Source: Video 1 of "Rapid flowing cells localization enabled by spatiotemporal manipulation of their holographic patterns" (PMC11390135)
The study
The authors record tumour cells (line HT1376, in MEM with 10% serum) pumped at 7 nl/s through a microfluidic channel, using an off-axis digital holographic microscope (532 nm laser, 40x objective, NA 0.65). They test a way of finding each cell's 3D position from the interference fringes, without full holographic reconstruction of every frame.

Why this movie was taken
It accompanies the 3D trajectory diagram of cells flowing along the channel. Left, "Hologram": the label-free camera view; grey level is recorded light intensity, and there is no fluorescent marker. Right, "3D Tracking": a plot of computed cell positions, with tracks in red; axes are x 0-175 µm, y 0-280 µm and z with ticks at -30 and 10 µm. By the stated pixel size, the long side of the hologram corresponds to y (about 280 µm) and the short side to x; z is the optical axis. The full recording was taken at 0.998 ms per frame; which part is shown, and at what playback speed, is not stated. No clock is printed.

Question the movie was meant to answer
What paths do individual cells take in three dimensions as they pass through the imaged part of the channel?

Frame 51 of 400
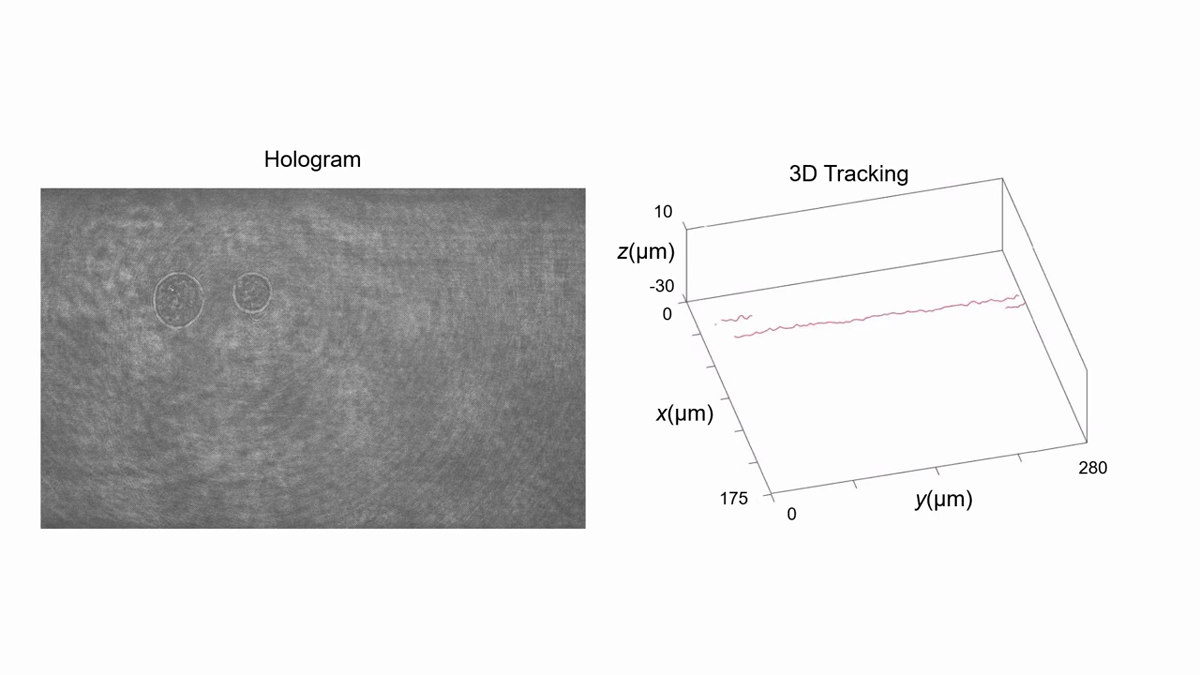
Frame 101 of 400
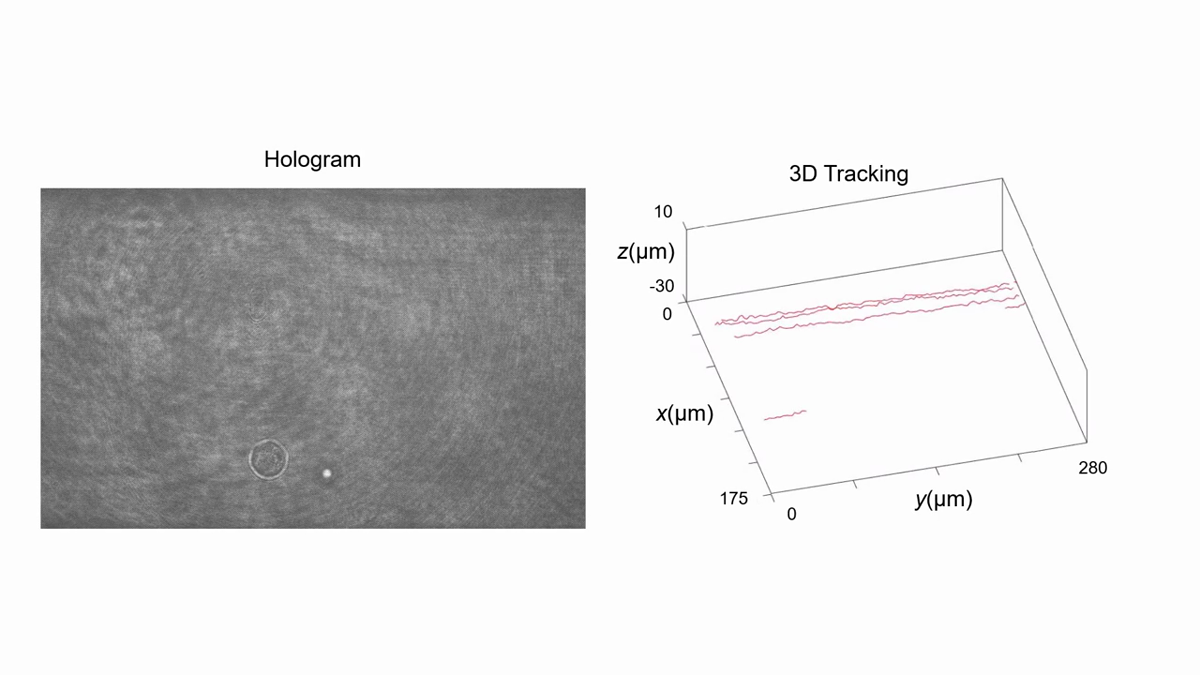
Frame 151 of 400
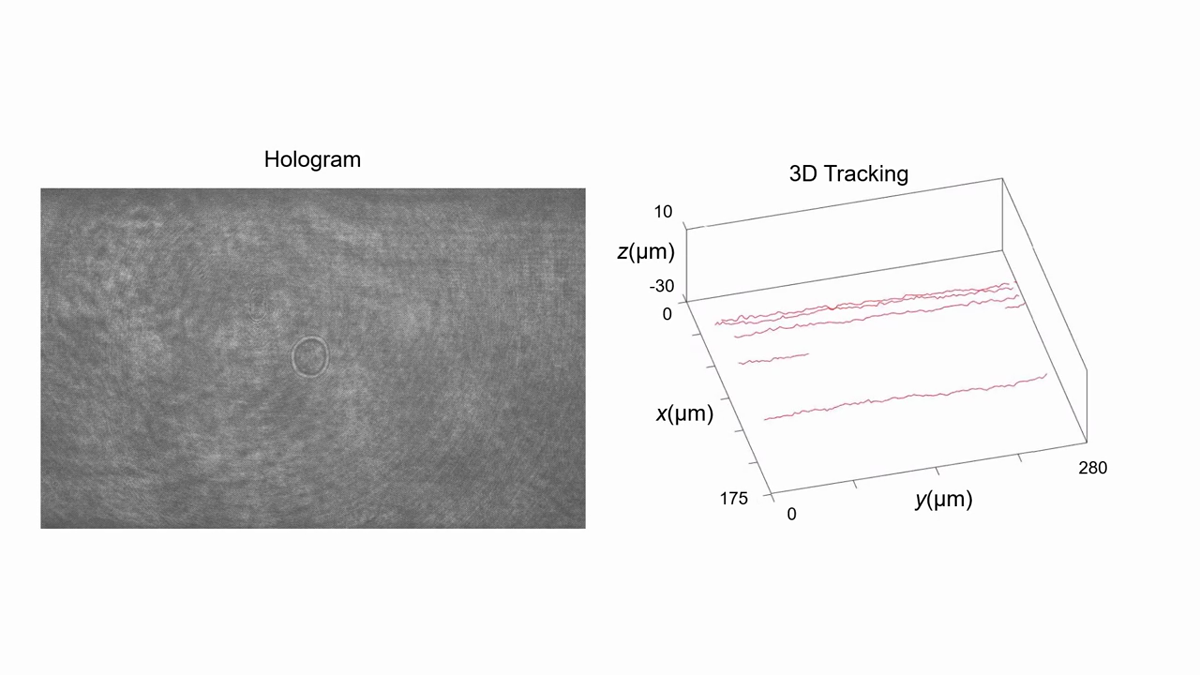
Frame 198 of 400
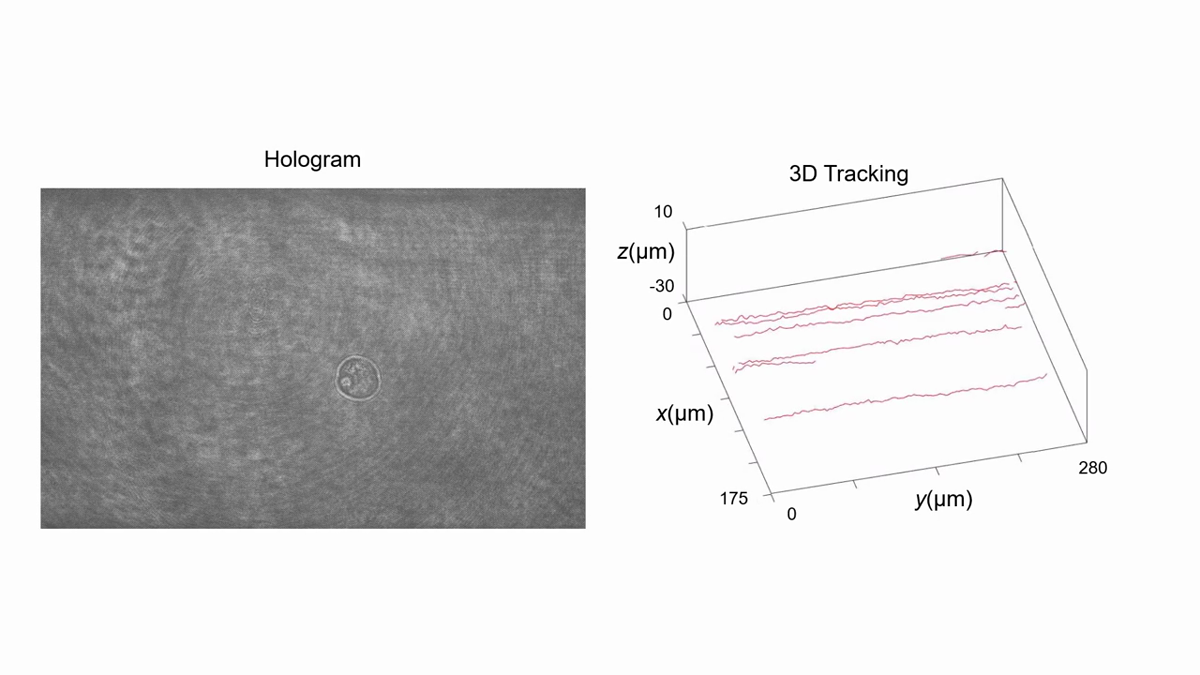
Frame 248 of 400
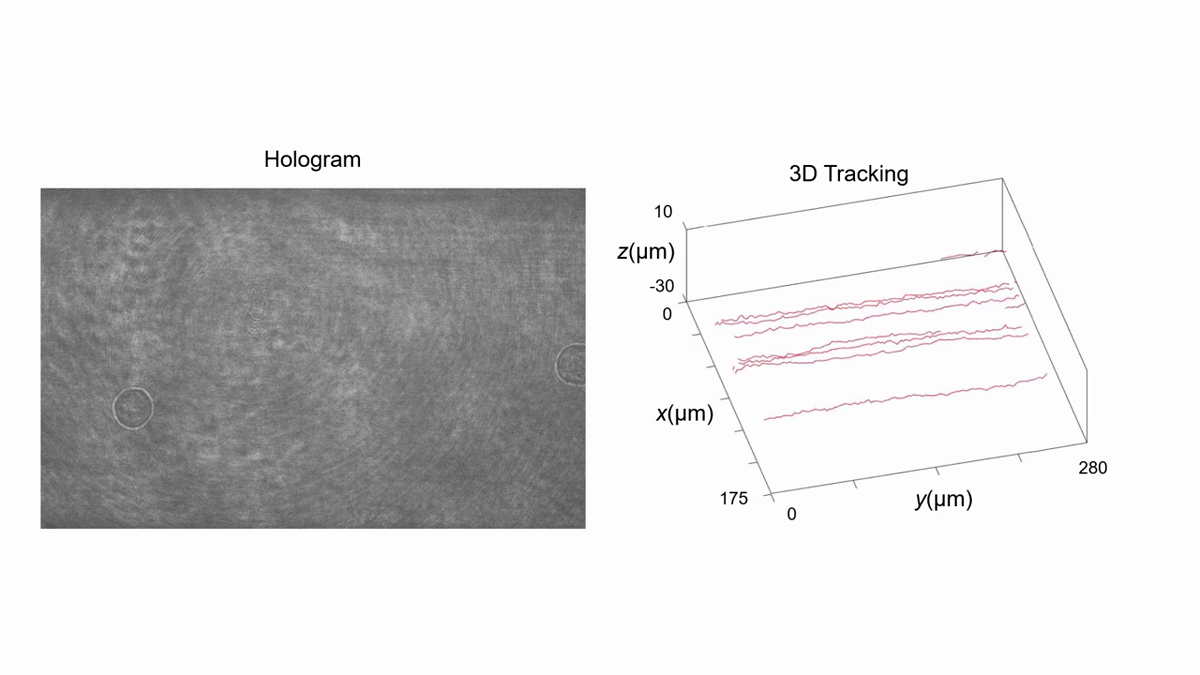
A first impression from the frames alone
Cells turn about half as often as contact rolling would require, so they probably slide over a thin fluid gap, and turning could act as a second depth gauge. Seen: a rim knob, a bright inclusion and recurring granule patterns give one turn per about 125-175 µm of travel, or 6-7.5 diameters. Established: a sphere rolling without slip advances about 3.1 diameters per turn, while a free sphere very close to a wall in shear advances about 5.5-6.3, rising with height. Inference: the cells are not gripping the wall. Taking travel per turn as roughly 4π times centre height in simple shear puts centres near 14 µm (27 µm cell), 12 µm (23 µm cell) and 10 µm (18 µm cell), leaving gaps of order 1 µm. This uses no fringe-based z, yet agrees with the z plot placing all lower surfaces near one plane. Recurrence and diameter errors are too large to trust individual gaps.

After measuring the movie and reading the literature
Flowing tumour cells' turning tracks their depth
In one movie, 11 of 12 fully tested tumour cells turned once per six to eight of their own diameters, about half the rate of rolling contact, and the distance travelled per turn followed the plotted depth of the cells.

What could not be tested comes first: there is one movie, no raw hologram, no stated channel height and no comparison of sticky and non-sticky walls. The cause of the turning, and any fluid gap, are therefore inferred.

HT1376 tumour cells drifting through this channel tumble as they go. A rim knob goes round and returns in about 29 frames; a bright vacuole returns after about 21. I aligned 13 cells and asked when each interior pattern came back. Twelve were searched over the full range: all peak beyond 5.9 diameters, none near the 3.14 of rolling contact, and 11 of 12 beat a frame-shuffled null. Against: lead2 fails the null, c369 barely passes at the edge of its range, and c285 was searched only above 100 µm. A mirror-image view at half a turn is the strongest mirror peak in 10 of 12, but not in the two largest cells.

Travel per turn is 118-201 µm, 7.0 ± 0.6 diameters, 0.45 of the rolling rate. For the cells tested, contact rolling is excluded. A free sphere in shear near a wall does this (established theory), and related papers already state that flowing cells rotate in the velocity gradient and find the 360° frame by travel. Travel per turn rises with radius (r=0.88), which fits one nearby wall.

The first reader's 'gap of order 1 µm' does not survive: nominal gaps run from -0.2 to 2.7 µm, within the errors of diameter and model.

The depth-gauge idea gains support. Height from turning (travel/4π) follows z read from the movie's plot, r=0.92 (n=13), residual SD 1.2 µm; the partial correlation given radius is 0.67 (p=0.016), or 0.66 (p=0.04, n=11) without the two weak cells. Against it: slope 1.29; z tilts with x (r=-0.80); track windows were hand-set after a first pass with mis-assigned z; p-values are uncorrected. Published near-wall results also disagree: measured lymphoid cells convert to 4.7 diameters per turn and the Goldman model to 7.6, so only relative height is supported.

The source paper's Figs 1, 2, 3, 5 and 6 show depth, radius and speed but no rotation; Fig. 4 was not opened and no supplement was available. New, as far as the open papers searched show, is the cell-by-cell comparison of turning with holographic depth: a modest extension of known physics that raw holograms and a known channel height could settle.

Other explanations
1. No-slip or adhesive rolling (3.14 diameters per turn): none of the 12 fully searched cells shows it; <2% for these cells. c285 not tested. 2. Recurrence from refocusing, fringe aliasing or fixed background: 11 of 12 beat a shuffled null, mirror images at half the period in 10 of 12, knob and vacuole seen directly; <3%. Not run: phase maps. 3. Bulk flow far from any wall: travel per turn would be several hundred µm and not tied to radius (theory); about 4%. 4. The depth agreement is only a shared size effect or a plot-reading effect: partial correlations speak against size alone, but n=13, z was read from a drawn plot with hand-set windows after a faulty first pass, and the first pass gave r=0.87 (n=11) even though the first cell's z was wrong in it (-5.0 v -13.9); about 30%. 5. Brief contacts or tethering: no stop seen beyond playback beats, but source frames are skipped, and c285 shows an unexplained speed jump at frames 299-303; about 5%.

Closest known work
Nearest: PMC9406712 (passages read). Same measurement: finds the 360° frame of cells in a channel by phase similarity and takes angle proportional to travel. Differs: used for tomography, not depth. It cites Pirone 2021 (Appl. Opt.), not opened. PMC10101968 (passages read): same cause already stated, cells rotate 'due to the torque generated by the velocity gradient', mainly about x. PMC4968475 (read in large part): rotation and translation of free spheres near a wall, simulation v Goldman model; notes that others estimated wall distance from translational velocity. AGAINST a simple reading: its measured Tissot lymphoid cells convert to 4.7 diameters per turn and its simulations turn about 50% faster than Goldman; the 7.0 here is nearer its Goldman row (7.6), so height from turning depends on the model used. PMC12521481: word search, no match. What is left as new: comparing turning-derived height with holographic z cell by cell, not found; non-open literature not covered.

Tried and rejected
First tracker lost the first, c285 and touching cells; replaced. Correlation of mis-tracked c285 discarded. First z extraction mis-assigned overlapping tracks (first -5.0, c285 -5.5); a second failed through a dilation bug; the one used has windows set by hand from frames in a check. c213 keeps a double z peak (-17.5, -15). 'lower' and 'lead2' have second peaks near -6, taken as the neighbouring track. Individual wall gaps rejected as unresolved: c129 is negative and c285 about zero. Absolute shear not reconciled: about 25 displayed frames per turn with two or three source frames per displayed frame (inferred) implies about 190/s, far above 7 nl/s in a 200 x 1000 µm channel; channel size is not in the text I read. Travel per turn needs no clock.

